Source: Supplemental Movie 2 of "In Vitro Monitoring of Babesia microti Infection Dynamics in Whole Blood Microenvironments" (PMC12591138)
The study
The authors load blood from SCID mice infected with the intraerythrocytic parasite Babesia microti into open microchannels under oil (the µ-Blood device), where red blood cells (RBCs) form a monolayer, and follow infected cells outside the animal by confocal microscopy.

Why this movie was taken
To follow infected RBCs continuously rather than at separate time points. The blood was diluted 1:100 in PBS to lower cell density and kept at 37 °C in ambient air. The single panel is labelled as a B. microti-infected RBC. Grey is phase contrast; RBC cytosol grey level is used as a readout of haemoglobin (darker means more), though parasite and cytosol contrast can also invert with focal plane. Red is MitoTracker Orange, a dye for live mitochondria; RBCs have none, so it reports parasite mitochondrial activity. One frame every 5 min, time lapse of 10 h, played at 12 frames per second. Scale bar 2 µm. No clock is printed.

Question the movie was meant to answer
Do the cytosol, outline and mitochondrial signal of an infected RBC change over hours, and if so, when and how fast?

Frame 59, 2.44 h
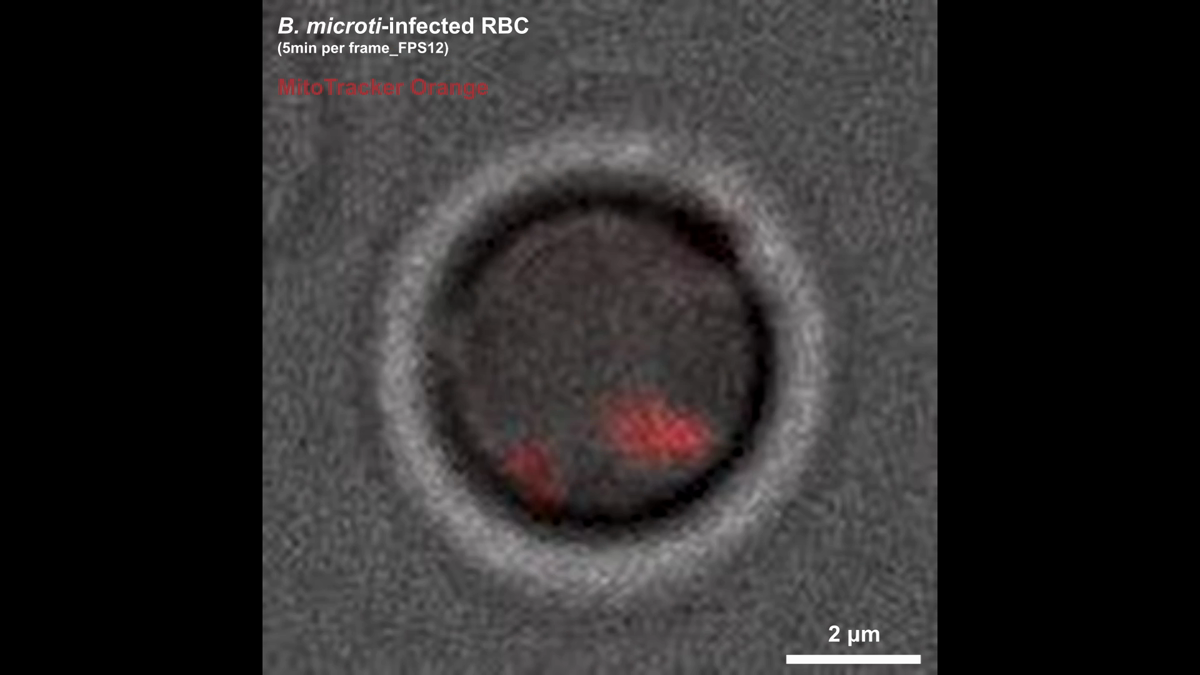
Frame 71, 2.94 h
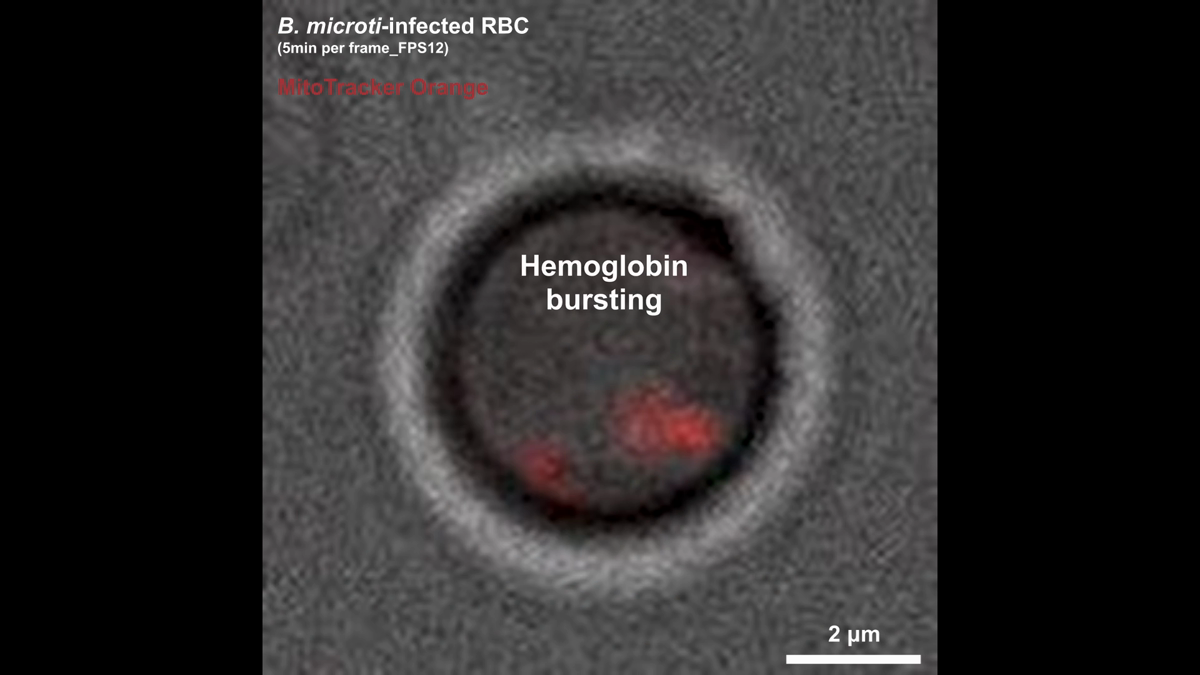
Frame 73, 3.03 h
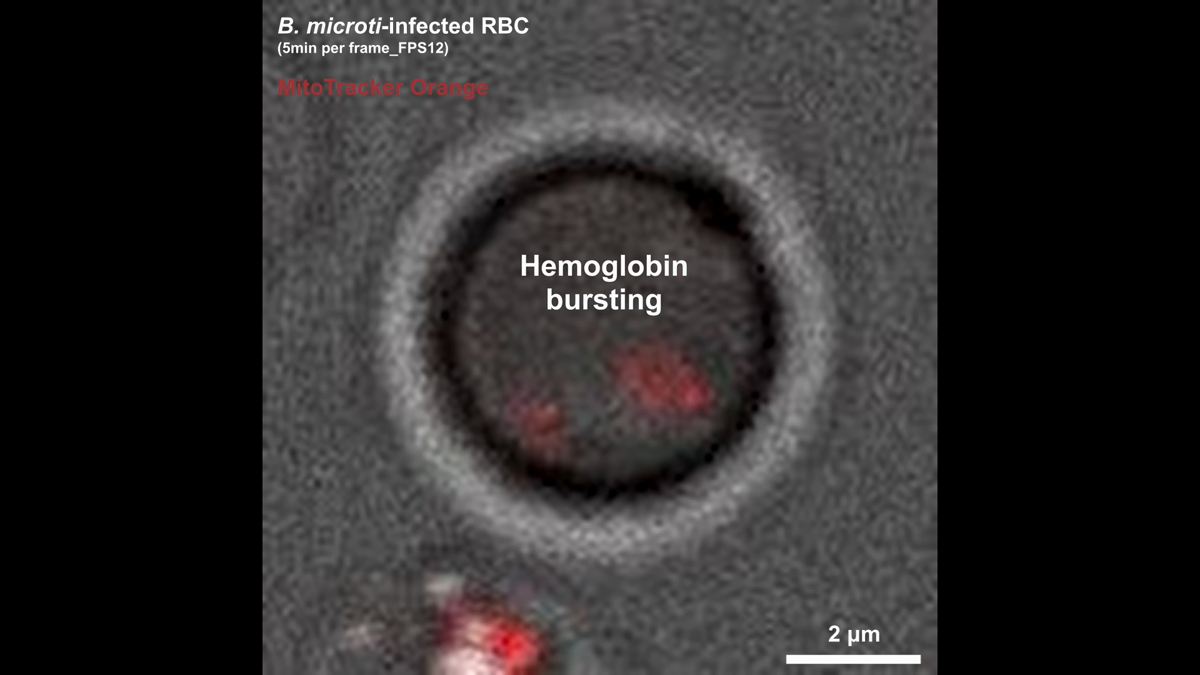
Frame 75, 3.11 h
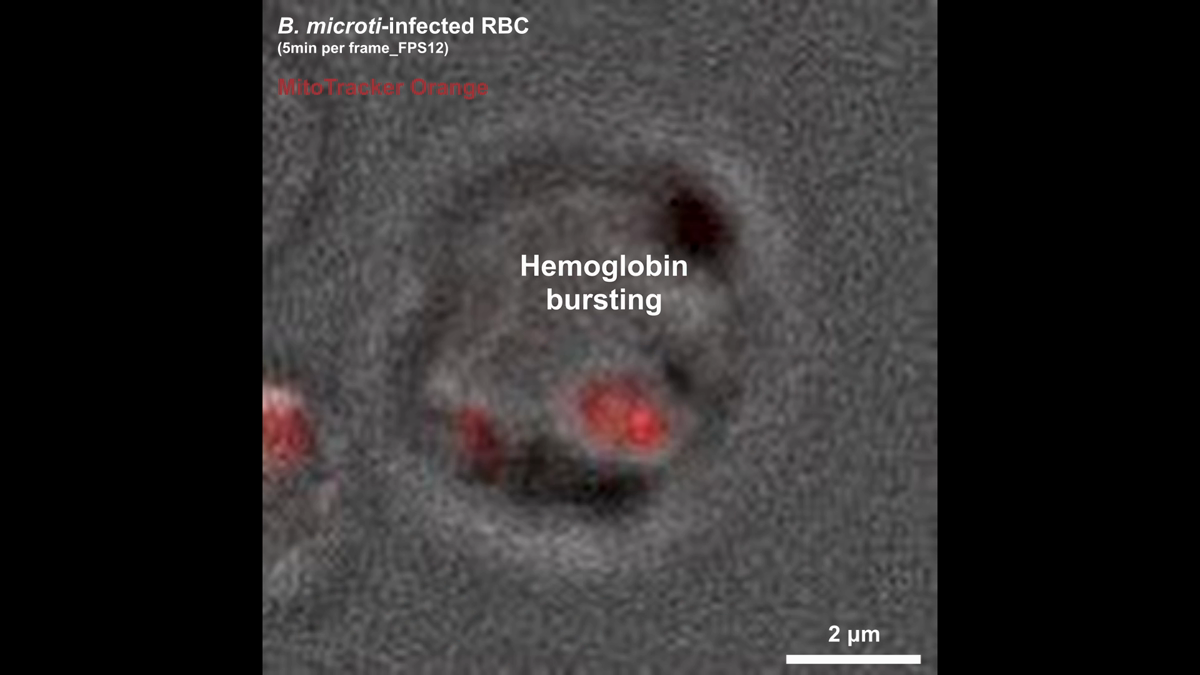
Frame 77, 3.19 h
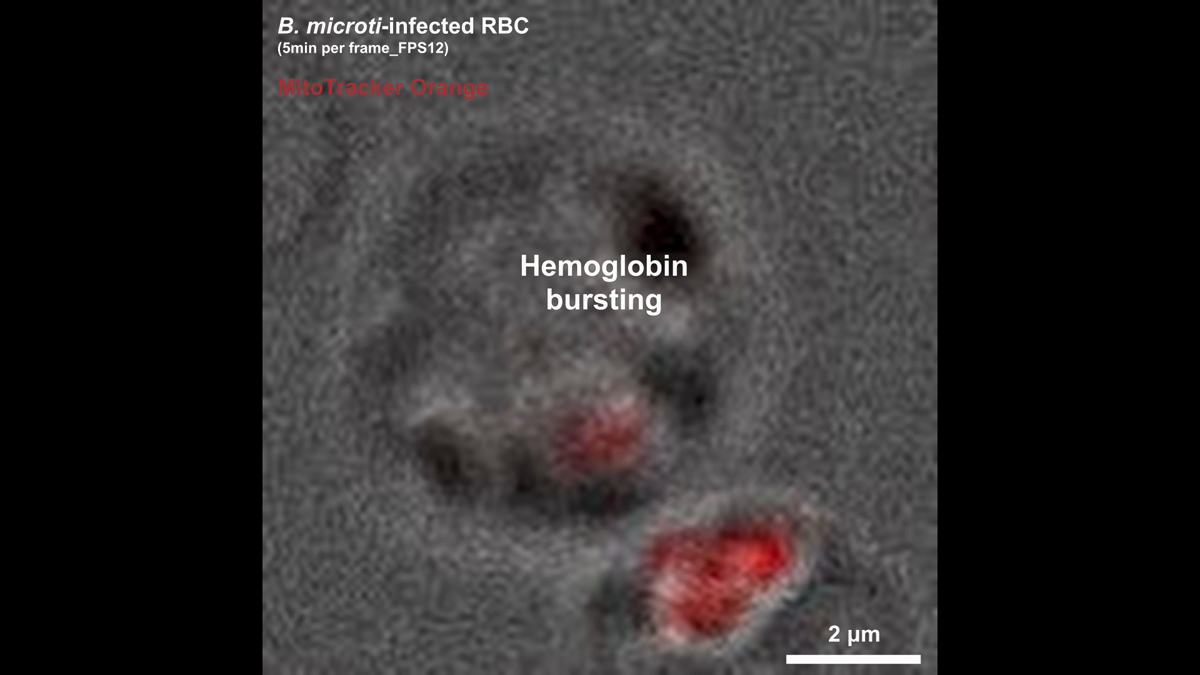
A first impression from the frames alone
Strongly labelled bodies visit the host in a cluster that brackets lysis. Seen: no labelled visitor is noted before 2.86 h. One is then outside at 2.86, 3.03, 3.11, 3.19 and 3.28 h, each time on a different part of the perimeter, and none by 3.36 h. The next noted visitor is at 6.64 h. Lysis falls inside this run, and the host shifts by about half a micrometre at 3.03 and 3.19 h. Inference: this may be one body staying near the host (free parasites, a platelet, or part of an infected neighbour) or a burst of local flow. Contact or flow could have triggered lysis of a fragile cell, or a neighbour's rupture may have released the material. Coincidence is quite possible in one cell.

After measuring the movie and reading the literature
Stained body circles a red cell at lysis
In one infected red blood cell, a brightly stained parasite-sized body shows up nearby in five of six consecutive frames around the moment the cell bursts, and the cell shifts away from it just before, but contact before bursting is not seen and a single event cannot show cause.

One cell, one lysis, one visit: cause cannot be tested here, and contact before lysis was looked for and not seen.

The sighting itself holds. The movie has 120 real time points, each repeated once. Red signal outside the host is at background in all 34 points to 2.75 h. A strongly labelled body then appears at 2.83 h, is out of view at 2.92 h, and is seen at 3.00, 3.08, 3.17 and 3.25 h at the bottom-left, left, bottom-right and upper-right: five of six points. Nothing comparably bright returns, although weaker objects pass later. Lysis lies between 3.00 and 3.08 h.

The host really moved. Into its last intact frame it stepped 0.43 µm upward, away from the body below, the largest of 36 intervals, the next being 11 px against 29. A neighbouring cell edge did not shift with it, and the same measurement recovers artificial shifts. Whether the body or a weak current pushed a loosely held cell is open. The nearest stained part of the body was still 1.6 µm from the host edge, though the border cuts the body off.

Its identity is inferred. A red area about 1.9 µm across fits the paper's free parasites. A pale outline beside it at 3.25 h may be debris or another cell's ghost. A platelet is not excluded, nor several bodies: related B. bovis parasites glide about 1 µm per second.

Several results count against a trigger. One internal mitochondrial signal had faded about sixfold and the cytosol had darkened before the visit, though focus also shifted. All ten plotted cells, chosen because they lysed, lose haemoglobin abruptly at scattered times. Of two cells shown before lysis in Fig 5k, one has a bright body at its flank and one has not. Chance overlap of one such run with lysis is about 4-6%, an after-the-fact figure.

The paper mentions neither visitor nor nudge, and its other figures do not show them. The nearest opened work shows B. divergens merozoites dragging and turning red cells. What is left as new is a single B. microti case ending in lysis of an already infected cell. I put a causal role at about 10% and the narrower novel reading, with a free parasite as agent, at 8%. The deciding test is the uncropped field: labelled contacts before lysis against matched times, with unlysed cells included, faster frames and a platelet marker.

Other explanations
1) Contact or local force triggered lysis, about 10%. For: host displaced in the last intact frame; in Fig 5k, 1 of 2 cells (RBC6) has a bright body at its flank before Hb loss and not after. Against: the other cell (RBC2) has none; 1.6 um from host edge to nearest red at frame 73; clear contact or near-contact is seen only after lysis (frame 77); decline began earlier; 5-min sampling cannot order events. 2) A neighbour's rupture released the body, with or without a shared trigger, about 15%. For: RBC1 and RBC2 in Fig 5i lyse near 165-190 min by eye; frame 79 shows a pale ghost-like outline beside the red body. Against: positions not given; eight others lyse at other times. 3) Platelet or white-cell fragment, about 5%: they have mitochondria; no marker. 4) Origin in this host: rejected, since the body is outside before lysis and both lower internal red spots remain at frame 75. 5) Stage drift or splice: rejected for the host step (fixed neighbour edge) and for the body (own phase outline). A weak current moving only loosely held objects is not excluded.

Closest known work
Nearest: PMC6148197 (opened in passages). B. divergens, about 1 frame/s: free MitoTracker-labelled merozoites contact, drag, flip and rotate erythrocytes, may leave, and were not seen to invade already infected cells; egressed pairs stay by the abandoned cell. Same: free labelled parasites near and moving red cells. Left as new: a B. microti case in which an already infected cell shifts and then lyses within 5 min. PMC3323635 (opened in passages): B. bovis merozoites glide up to 1.2 um/s and attach to several RBCs, so one body could circle a host between frames; no lysis of a contacted infected cell in the passages read. PMC12591138 (source, opened): free merozoites and abrupt Hb loss, not linked. From search results only, not opened: PMC10266116, PMC9585353, PMC7463348. Two searches for contact-triggered lysis found no match; this covers open titles and abstracts only.

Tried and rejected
Stage drift as the cause of the host step: rejected with a fixed neighbour edge and artificial-shift controls. Duplicated frames: they halve the apparent number of sightings but do not create the body. Material from this host: rejected by timing. Movie 1 as control: unusable. Fixed-reference grey detector before lysis: dominated by host drift and halo, so only red was used; unlabelled visitors before lysis were therefore not counted. Late grey detector: most entries at 22-36 are noise level, so only the larger ones seen by eye or well above that are named. Frame 57 to 59 host step (11 px) not counted: the neighbour edge shifted too. Ghost displacement at frame 75 is approximate because the cell changed shape. Contact before lysis: looked for, not found.

